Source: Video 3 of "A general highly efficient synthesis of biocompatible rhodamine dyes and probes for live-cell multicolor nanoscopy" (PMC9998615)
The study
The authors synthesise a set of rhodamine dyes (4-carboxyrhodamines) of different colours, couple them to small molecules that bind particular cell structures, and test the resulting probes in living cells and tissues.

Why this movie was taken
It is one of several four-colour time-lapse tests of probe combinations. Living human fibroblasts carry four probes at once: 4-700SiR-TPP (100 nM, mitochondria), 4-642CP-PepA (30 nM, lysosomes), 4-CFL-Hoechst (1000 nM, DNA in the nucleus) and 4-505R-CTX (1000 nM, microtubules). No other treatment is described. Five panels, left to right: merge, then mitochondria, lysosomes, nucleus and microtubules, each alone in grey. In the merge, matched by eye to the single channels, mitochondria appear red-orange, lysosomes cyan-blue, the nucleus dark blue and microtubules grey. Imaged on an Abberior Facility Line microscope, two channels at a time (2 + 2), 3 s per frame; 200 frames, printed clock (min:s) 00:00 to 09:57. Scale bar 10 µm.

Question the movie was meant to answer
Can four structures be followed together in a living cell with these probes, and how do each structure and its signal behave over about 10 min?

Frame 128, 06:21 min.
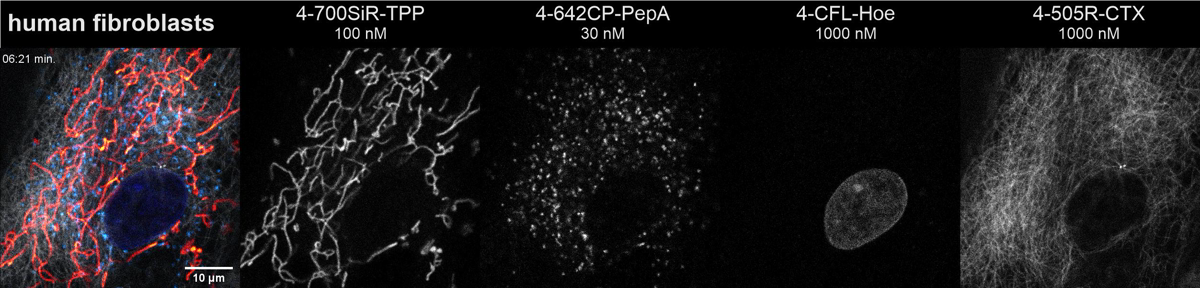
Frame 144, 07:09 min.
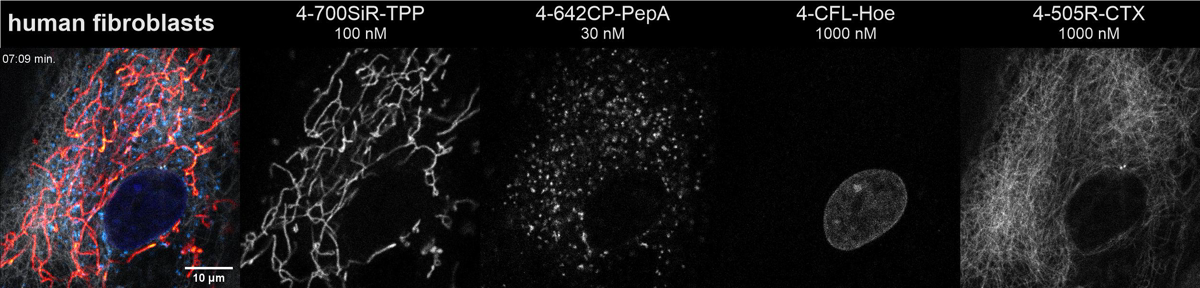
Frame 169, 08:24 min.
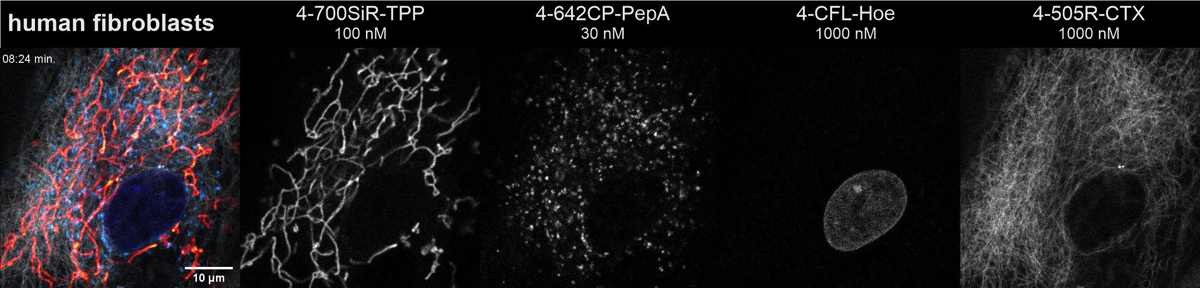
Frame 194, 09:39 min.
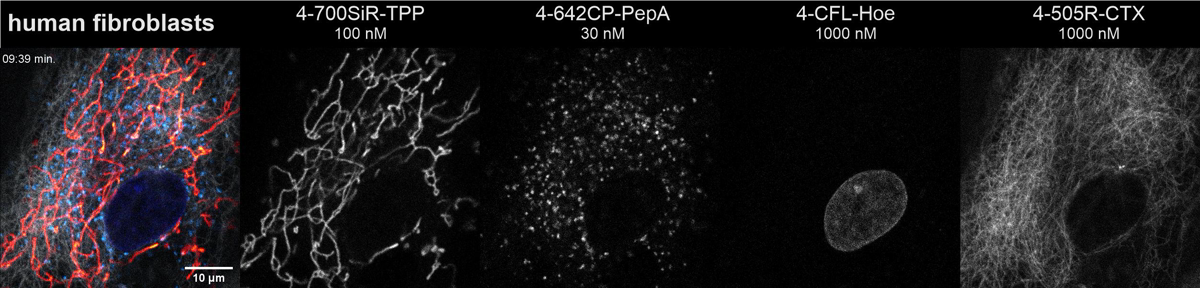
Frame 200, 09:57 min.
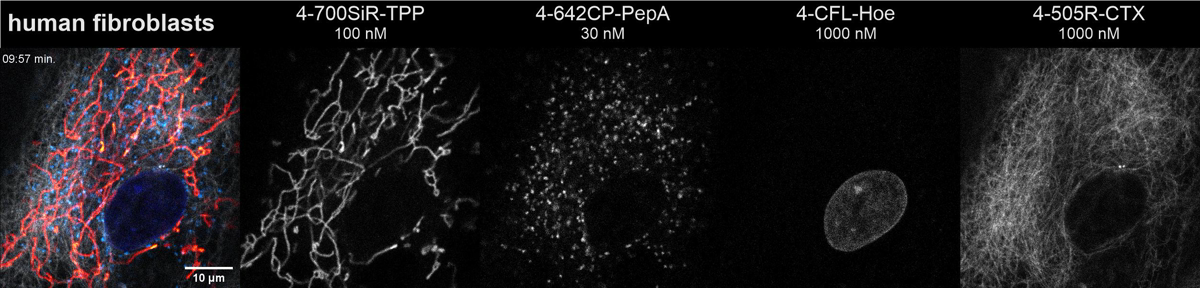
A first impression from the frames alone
A TPP-rich end persists in an apparently continuous mitochondrion for more than 2 min after joining. Seen: after the L-shaped rod straightens (about 07:39) and meets the network (about 07:51), its lower part, derived from the bright rounded piece, stays clearly brighter in TPP than its upper limb up to 09:57. Known: TPP cations distribute with membrane potential, and matrix contents usually mix within seconds to minutes after full fusion. Inference: the pieces may be joined only at the outer membrane or merely touching; the inner membrane may be electrically compartmented; or the lower part may be thicker or better in focus. The retained step tests whether the apparent fusions in this movie are real.

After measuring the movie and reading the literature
Bright end of a joined mitochondrion stays bright
In one apparent joining of a bright mitochondrial piece with a dimmer one, the brightness difference lasted more than two minutes to the end of the movie, but the bright part is also slightly wider and was already bright before contact, so the movie cannot show that the fusion was incomplete.

What cannot be tested comes first. Deciding whether two mitochondria have fully fused needs a matrix marker, a dye that ignores membrane potential, or a z-stack. The movie has none, so the cause of the brightness step is untested, and only one event was examined (1 of 1).

The observation holds. A rod assembled from a bright rounded piece and an L-shaped rod can be traced from frame 155, and its top reaches the dim network by frames 157-160. The lower part is brighter in 41 of 41 frames from 160 to 200, by 1.51-fold in amplitude. The step grows from 1.39 to 1.67 because the upper limb dims while the lower shows no measurable change. The same measurement registers a brighter patch of the upper limb fading, so a decaying step would have shown. Drift, repeated frames and saturation do not explain it, and other structures at those rows step the opposite way.

The meaning is open. The bright part is about 10% wider by fit, was already bright before contact, and descends from a wide body that still ends in a hook. Tubes with equal dye concentration but unequal thickness would give 2-36% widening for this brightness step. Thickness need not even out after joining, so a retained step is not a clean test of fusion.

The thickness account has evidence against it. Widening is clear on the left (40 of 41 frames) and marginal on the right (26 of 41); the lower part is narrower than most tubes as bright as it is; brightness and width correlate weakly, r = 0.11; three of the five best-matched simulations predict more widening than seen. I put it at about 60%.

The pieces may merely abut: the edge is sharp, the rod bends there, and an earlier contact came apart. But the dip is weak, present in 25 of 41 frames. Outer-membrane-only fusion or an electrical barrier is not excluded and has no specific support.

Brightness steps of at least 1.5-fold occur in 15-41% of sampled branches across all four movies, an upper bound. The source paper does not address this in Fig. 6, Supplementary Fig. 27, Supplementary Table 6, or the methods, review and text passages read. The nearest opened paper, PMC3981180, already shows contiguous, apparently fused mitochondria that do not mix their matrix, using proper markers; PMC6856616 shows uneven potential within one mitochondrion. Nothing is left as new beyond one further unexplained example.

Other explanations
1. Two mitochondria abutting or overlapping, with different dye content or thickness. For: sharp edge; a rod bend at the junction (upper limb moves 1.4 px sideways, lower 0.9 px); the earlier contact came apart; the upper limb dims and the lower does not. Against: the dip is weak (25 of 41 frames, ratio 0.95), and both parts move the same way. About 45% that the junction is not fused; compatible with the thickness account.
2. Outer-membrane-only fusion or inner-membrane electrical compartments. For: the narrow width for its brightness leaves room for a concentration difference. Against: nothing specific; no second marker. About 6%.
3. Focus. For: no z-stack. Against: the dim limb is the narrower one, and the edge is sharp rather than graded. About 10% as main cause.
4. The collapsed L arm doubles the lower part. For: integrated ratio reaches 1.96 late. Against: the lower part was bright before the arm collapsed, and the arm material appears in the upper limb (frames 154-156). A hairpin already present in the rounded piece remains possible and belongs to the thickness/folding account.
5. Row or display artefact. At rows 138-140 other structures step in the opposite direction (-41 to -73; panel sd 20), the candidate +71, so a brightening of lower rows is excluded; my earlier statement that neighbours do not step at this row was not supported and is withdrawn. Low saturation, no duplicates. About 2%.

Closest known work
PMC3981180 (opened; nearest): mitochondria that look fused on the confocal often do not share matrix paGFP; individual mitochondria can hold different potentials, and OPA1-dependent coupling equilibrates them. Same: apparent continuity without mixing. Differs: independent matrix, potential and pH probes, many events; here one event and one uncalibrated dye.
PMC6856616 (opened): cristae within one mitochondrion can hold different potentials; a tip can stay polarised beside a depolarised region. Same: uneven cation dye along one mitochondrion. Differs: cristae scale, Airyscan/STED with a reference dye.
PMC3359327 and PMC2912852: search listings only, not opened.
Left as new: nothing beyond one further unexplained example.

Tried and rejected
Free ridge trace before frame 155 jumped between structures; that part of the kymograph was discarded. Summed piece intensity fell about 25% over frames 81-105, but material left the window and the field bleaches, so it is not read as dye transfer. Half-pixel network width measure showed no width-step link (-0.14 to 0.05) in the four movies; it goes against the thickness account or is too coarse to test it. The finer ridge test gave r = 0.11. The branch scan found the candidate at frames 185 and 199; at 157 and 171 it chose other points of that branch. Lysosome panel: no lysosome seen persistently seated on the bright part, by eye at 12 frames. Relaxation control: the excess in the upper limb at y 132-137 falls from 163-172 (156-170) to 121-136 (186-200) in the same measurement, so a fading step would have been registered. Persistent dip as evidence of a gap: weakened (25 of 41).

